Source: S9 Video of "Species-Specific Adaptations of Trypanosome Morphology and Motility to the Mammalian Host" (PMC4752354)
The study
The authors use high-speed microscopy to compare the swimming, flagellar beating and cell shape of four livestock trypanosome species (T. vivax, T. brucei, T. evansi, T. congolense) in blood, in media of different viscosity and among artificial pillars.

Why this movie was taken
It is one of a series used to analyse single flagellar beats of individual parasites. It shows a T. vivax strain IL 1392 cell, of the type the authors label "normal waveform", in a fresh, undiluted wet film of blood from an infected mouse. There is no fluorescent marker; the image is greyscale, in one panel, with mouse blood cells around the parasite. The white lines were added by the authors: each marks the position of the parasite's posterior end at the start of a new flagellar beat. The flagellum is attached along the cell body, and its tip is at the anterior end. Recorded at 500 frames per second (2 ms per recorded frame); playback speed and total real time are not given, and no clock is printed. Scale bar 10 µm.

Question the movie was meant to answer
How does the parasite's position change from one flagellar beat to the next, and how do its speed and direction relate to its flagellar beating and its surroundings?

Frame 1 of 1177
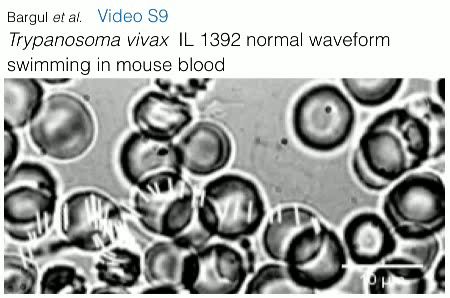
The system is a single *Trypanosoma vivax* swimming through the plasma between mouse red cells. A trypanosome's motor is one flagellum, with a dynein-driven axoneme stiffened by a paraflagellar rod and attached along the cell body, so each bending wave deforms the whole parasite. In trypanosomes generally, waves running from the anterior tip toward the base pull the cell forward tip-first, while base-to-tip waves back it up or reorient it. At this size viscosity abolishes coasting, so progress must be earned beat by beat, and neighbouring cells may act as obstacles or as surfaces to push against.

The red cells are crowded and partly overlapping, a few look crenated, and open plasma lies mainly above the crowded band. A slender, dark profile among the red cells near the left end of the marked track is probably the parasite, but its flagellum and polarity cannot be resolved in this still.

The authors' marks already record the whole run, winding through the crowded band. Where they bunch beside the left-hand cells, successive beats gained little ground; where they spread out, roughly 1–2 µm separates many beats. The movie should show whether waveform, beat rate or contact with red cells explains that difference.

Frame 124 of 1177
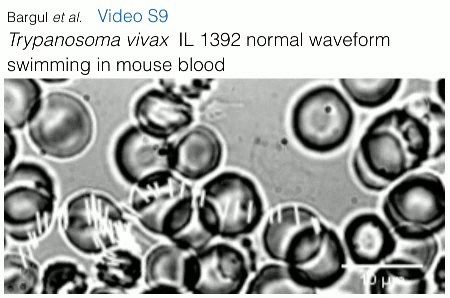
The trypanosome is swimming steadily, tip first, out of the left-hand gap and into the red-cell cluster. The slender dark profile in the plasma beneath the left red cell is its rear: it is drawn in behind the rest, advances about 6 µm along the marked track, and ends as dark folds at the left edge of that cell. Ahead of it, a dark band over the next red cell reshapes rhythmically, about once every 23–26 frames, and its bends mostly run back toward the left cell. Both are probably parts of one parasite, since *T. vivax* is about 20 µm long. Waves running from the front toward the trailing end are what pull a trypanosome forward, so the flagellar tip is probably leading, although it is not yet exposed.

The gain is a little over 1 µm per beat, so here each beat turns into real progress even among crowded cells. The left red cell looks rounder once the profile has left its lower edge, and the two cells above the track slide into greater overlap. Contact with the beating body probably drives this, but slow drift in the film could contribute.

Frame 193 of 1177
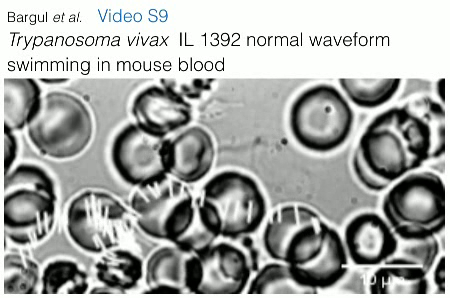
The parasite is extending its anterior end out of the red-cell cluster into open plasma while its rear follows. From about frame 130 a fine line repeatedly sweeps through the plasma beside the upper right cell, about once every 20–24 frames. This rhythm matches the bands over the middle cell just behind it, so the line is the flagellum-bearing tip rather than a drifting strand, and the parasite swims tip first.

Behind it, the dark band over the middle red cell keeps shifting with each beat and then fades along its lower part, as the undulating body slides through. The broad dark band at the left edge of the left red cell is probably the trailing posterior. It moves only about 2–3 µm along the track in roughly three beats, so the rear still gains close to 1 µm per beat.

The upper right cell has shifted left, narrowed and developed an internal crease. The beating parasite may press on or tilt this cell, or part of its body may lie across it.

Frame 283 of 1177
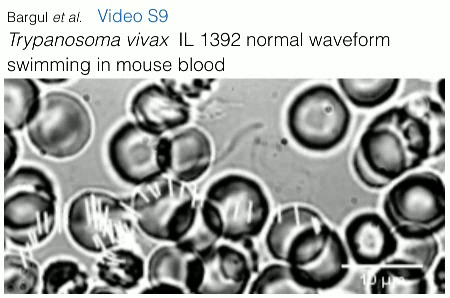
The parasite is beating its free-moving anterior end through open plasma while its body works forward among the red cells. The fine projection arches, straightens and takes a shallow S-shape about once every 20–24 frames. Its bends reach the tip first and the stretch beside the red cell a few frames later, so they travel from tip to base, the direction that pulls a trypanosome forward. Broken segments recur in each cycle, probably because the beat leaves the focal plane, as a rotating, three-dimensional beat would. About 5 µm was visible before and 7–8 µm is now, so the tip probably reached further, although focus affects its apparent length.

The crease in the upper right red cell changes with each bend and now lines up with the projection, so it may be partly the parasite's own body lying over or under the cell. The rear creeps only about 2 µm across the left cell, a smaller gain per beat than at the start although the rhythm is unchanged.

The gap between the upper right cell and its lower right neighbour widens by about 1 µm. A distant isolated red cell also shifts, but less, so parasite pressure and drift may both contribute.

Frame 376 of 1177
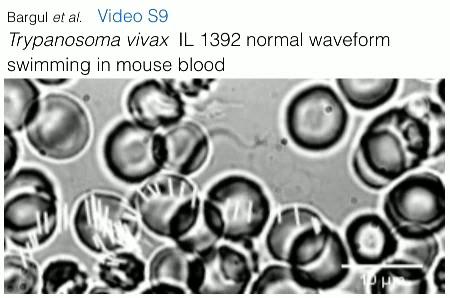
The trypanosome is drawing its rear across the left red cell toward the cluster while its flagellum beats regularly in the plasma. The exposed flagellum repeats the same cycle of arch and S-shape about every 20 frames, and each crest and trough visibly travels from the tip back to the red cell. These are tip-to-base waves, the forward-swimming beat of trypanosomes.

The broad dark band leaves the left edge of the left red cell, and density moves to that cell's right side, so the posterior has probably crossed most of the cell, gaining about 2–3 µm in four or five beats. The left cell becomes rounder and shifts about 1 µm toward the middle cell. The dark density along the middle cell's upper edge is probably a part of the body further forward. The tip's reach grows only by 1–2 µm, so the body between may be more bent, and less of each beat becomes progress than at the start.

The crease in the upper right red cell swings from its lower edge into a thick, oblique rod leading toward the flagellum's exit. This strengthens the view that it is largely the parasite's body. That red-cell group shifts about 0.6 µm, more than the distant isolated cell, consistent with pushing plus some drift.

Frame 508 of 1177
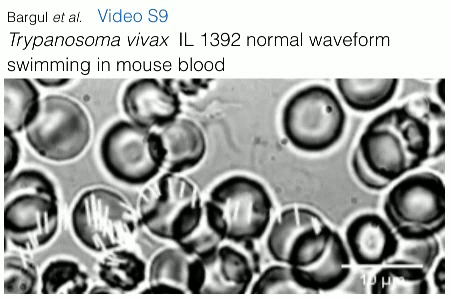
The parasite keeps a regular, forward-type beat, yet its rear stalls at the gap between the left and middle red cells while its flagellum swings to a new heading. Tip-to-base waves still pass about every 18–20 frames, slightly faster near the end. The dark patch at the left cell's right edge, probably the posterior, reaches the gap by about frame 430 and then slips back by roughly 1 µm. The same waves therefore no longer carry the cell forward, which points to resistance at the gap, or to holding by a neighbouring cell, rather than to a loss of beating.

Dark density shifts from the middle cell's upper edge to its left side, then becomes a thick bar running to its top, opposite the upper right cell. There the oblique rod flattens against the lower right rim. These segments probably form one curved body leading to the exposed flagellum, which reaches 7–8 µm as an S, then arches and turns steeply downward with only about 5 µm visible.

The upper red cells move about 0.4–0.5 µm, while the distant isolated cell moves about half as far in the same direction, so drift accounts for part of their movement.

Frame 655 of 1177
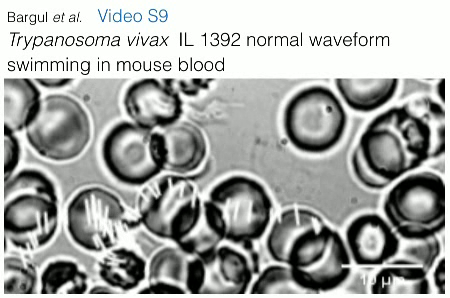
The parasite stops its regular beat. The tip-to-base waves that passed about every 20 frames end near frame 525, and for the rest of this interval the flagellum bends only slowly. It folds close to the upper right red cell, then holds a loop that changes little for some 60 frames, the time of about three earlier beats. The loop then withdraws from view, and a thicker, dark bend appears under that cell's lower right margin. This probably belongs to the front of the body coming round, so the anterior end may be turning back toward the red-cell band.

Over the middle cell, one large bend moves slowly from the left side toward the upper right cell, that is, from the rear toward the front. This is the direction expected of a base-to-tip bend, although sliding of the bent body could look similar. The rear appears to shuttle back and forth by about 1.5 µm at the gap without leaving it. In *T. brucei*, loss of forward beats halts the cell, and a few reverse beats then reorient it (PMC3499580); a similar switch is a plausible explanation here.

The left cell moves back about 0.7 µm near frame 610 while the isolated cell hardly moves, which favours release of local pushing over drift.

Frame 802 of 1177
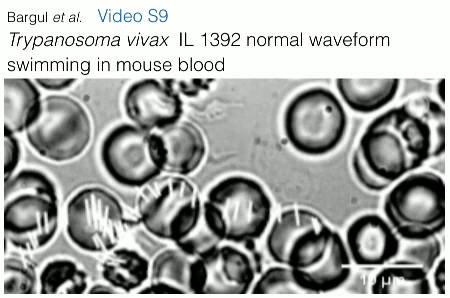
The parasite goes nowhere because its propulsive rhythm is still off: no regular beat passes along the flagellum in this interval. A tight hairpin first forms in the plasma below the upper right cell and springs open near frame 690 into a shallow S. The flagellum then deforms slowly, from S to U to an open V, and is nearly straight and pointing outward at the end. This single unfolding takes about 110 frames, the time of five earlier beats.

Over the middle cell, the dark body changes just as slowly from a diagonal arc to a sharp J-shape, then to a strong arc along the upper left side, and back close to its starting diagonal. Dark density comes and goes in the gap, ending as a thin bridge, so the posterior is probably still there, shifting back and forth by about 1.5 µm. The large bends again drift mostly from rear to front. Lost or reversed beating therefore explains the lack of progress at least as well as being wedged, though resistance at the gap could have triggered the change.

The swing toward the marked track proves temporary, since the flagellum again faces open plasma. Neighbouring cells barely shift.

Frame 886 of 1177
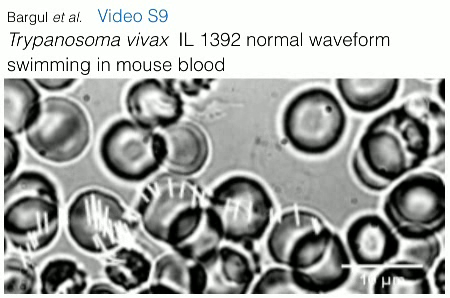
The parasite turns and then restarts its beat. The flagellum, almost straight, swings down like a rod past the upper right cell's margin into the space above the right-hand cell, and the dark body segment slides to the upper right cell's lower edge and disappears. Thin, rapidly changing lines then appear where the middle and right-hand cells meet, probably the flagellum entering there. From about frame 865 they oscillate regularly again, some 340 frames after the rhythm stopped. Because the whole front moves and beating resumes on the new line, this is probably a true reorientation. Resuming forward beats after a halt is also how *T. brucei* sets off in a new direction (PMC3499580).

The upper right cell becomes smooth and round and shifts about 0.5 µm away from its partner, while the isolated cell barely moves. Most of the crease therefore came from the parasite lying across or against it.

The rear slips back until about frame 825, then returns toward the gap as the body's dark diagonal shrinks to a patch on the middle cell's upper left edge. The left cell is drawn to a point at the gap, so the posterior is probably still there.

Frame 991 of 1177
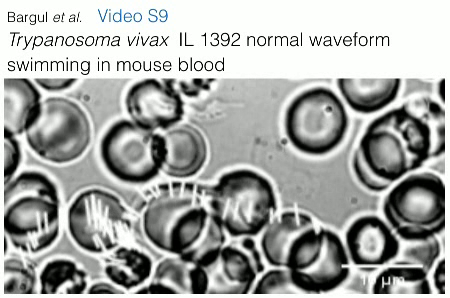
The parasite has recovered a regular forward beat and is committing to its new heading, laying its body along the middle red cell's upper edge while its front works into the right-hand cell. Bends sweep along this line about every 27 frames and run from the front back toward the trailing end, so these are again tip-to-base waves, somewhat slower than before the pause. A patchy arc on the middle cell's edge becomes an almost continuous, flatter dark band leading into the right-hand cell, about 10 µm of the body and beneath a row of the authors' marks. No flagellum reappears in open plasma, which supports a true turn.

Dark lines sweep across the right-hand cell with each beat, probably the flagellum beating over or under it. The rear leaves the gap and gains about 3 µm in four beats, so waves, heading and progress now agree. With the body less folded, more of each beat can probably become forward movement.

The right-hand cell is pushed about 0.7 µm toward the plasma, and the next cell along the track shifts toward it. The isolated cell moves less and in another direction, so local contact is likelier than drift.

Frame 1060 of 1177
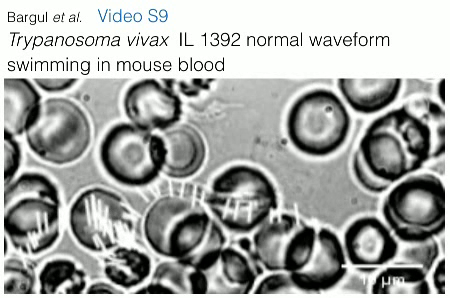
The parasite is now making its fastest headway: straightened along the track, it threads forward through the cells, its rear following the path its front opened. The dark body band along the middle red cell's upper edge clears from its trailing end forward, while nearly parallel dark lines come to span the right-hand cell. The rear gains about 6–7 µm in two to three beats, roughly 2–2.5 µm per beat, compared with almost no net gain during the long pause. The beat, still tip-to-base and roughly every 25–27 frames, is not faster than before, so progress rises because each wave carries the cell further. A straighter body, an unobstructed rear and red cells to push against could all contribute.

The flagellum has probably reached the next cell along the track, where dark folds appear and change near its upper edge. The right-hand cell is notched where the body enters and becomes more angular below it, while the next cell shifts about 1 µm toward it. The isolated cell moves slightly the other way, so contact or local flow is likelier than uniform drift.

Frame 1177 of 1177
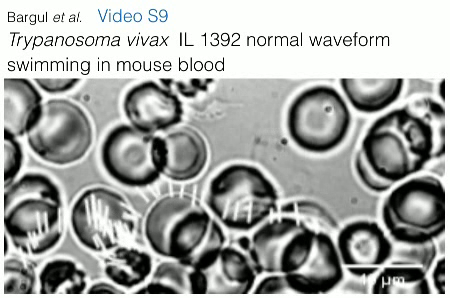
The parasite is threading out the far side of the right-hand red cell, its front leading and its rear following. From about frame 1085 a thin arch appears in the plasma above the next cell, slides back toward the right-hand cell, disappears and returns about every 24 frames. This is the flagellum beating, with bends again running from tip to base. With each beat it emerges further, until it ends as a broad arch reaching the small angular cell, with about 8 µm exposed. The dark lines still crossing the right-hand cell are probably the trailing body, as the middle cell's upper edge is now nearly clear.

Front and rear both gain roughly 5 µm along the marked track in about five beats, close to 1 µm per beat. Bending is strong and regular throughout, so strong bending does not prevent progress when it travels as tip-to-base waves along an open path.

The right-hand cell loses its notch and rounds up, as it would if it had been pressed, or merely overlapped, by the passing body. The small cell shifts about 0.6 µm toward the parasite, but the isolated cell moves almost as far in another direction, so contact is uncertain.

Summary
*T. vivax* swims with one flagellum attached along its body, so each bending wave deforms the whole cell. With no inertia to coast on, it advances only while waves push on plasma or neighbouring cells. Times are frame numbers, because playback speed is unknown.

The run has three phases. First (1 to about 525), the parasite beats regularly, every 20–26 frames. The exposed flagellum shows waves running from tip to base. Its rear gains about 1 µm per beat until frame 220, then slows and stalls at the gap between the left and middle cells by about 430. Second (about 525–865), the regular beat stops. The flagellum holds loops and unfolds slowly, the rear shuttles by about 1.5 µm, and the front finally swings toward the right-hand cell. Third (about 865–1177), tip-to-base beating resumes every 24–28 frames along the new heading, and the cell threads forward. By 1177 about 8 µm of the front arches out beyond the right-hand cell.

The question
Largely. Ground gained per beat varies more than the beat itself: about 1 µm at first, almost nothing from about 430, and up to 2–2.5 µm at 991–1060, although the beat is then slightly slower. The authors' marks agree: they crowd within about 0.5 µm at the left cell and lie about 1–3 µm apart along the middle and right-hand cells. Speed therefore depends on whether regular tip-to-base waves are running and on how freely body and rear can follow. Direction changes while the regular beat is off, and progress returns with it. If each movie frame is one recorded frame (2 ms), the beat is about 18–25 per second, similar to the 18 per second reported for *T. brucei* (PMC3499580). Absolute speed rests on that assumption. The posterior was often hidden, and the last marks lie ahead of where I place it at 1177, so the marks may come from a longer recording.

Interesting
1. The turn follows a halt of the beat. The rear stalls (about 430), the rhythm stops (525), slow bends drift mostly from rear to front, the front swings round (802–886), and forward beating restarts. In *T. brucei*, a halt and a few reverse beats can change direction before forward beats resume (PMC3499580). The halt and restart are clear; slow reverse bends are likely but not proven, since sliding of a bent body could mimic them. Whether resistance caused the halt is open. Test: label both ends, score wave direction for each beat, and confront the cell with pillars of varied spacing.

2. The rear stalls at the gap about 100 frames before the beat stops. It could be wedged or held by a red cell; *T. vivax* adheres to sheep red cells through its body and flagellum (PMC4884851). Low confidence in either. Test: compare non-adhesive pillars with red cells, with the posterior labelled.

3. The upper right red cell creases and becomes round after the parasite leaves (283, 886), and the right-hand cell loses its notch by 1177. This could be elastic indentation, tilting, or overlap with the body. Earlier work found that *T. brucei* displaces red cells but does not deform them (PMC3499580), so overlap or tilting may explain much of it. Test: three-dimensional imaging with labelled membranes, and chemically stiffened red cells.

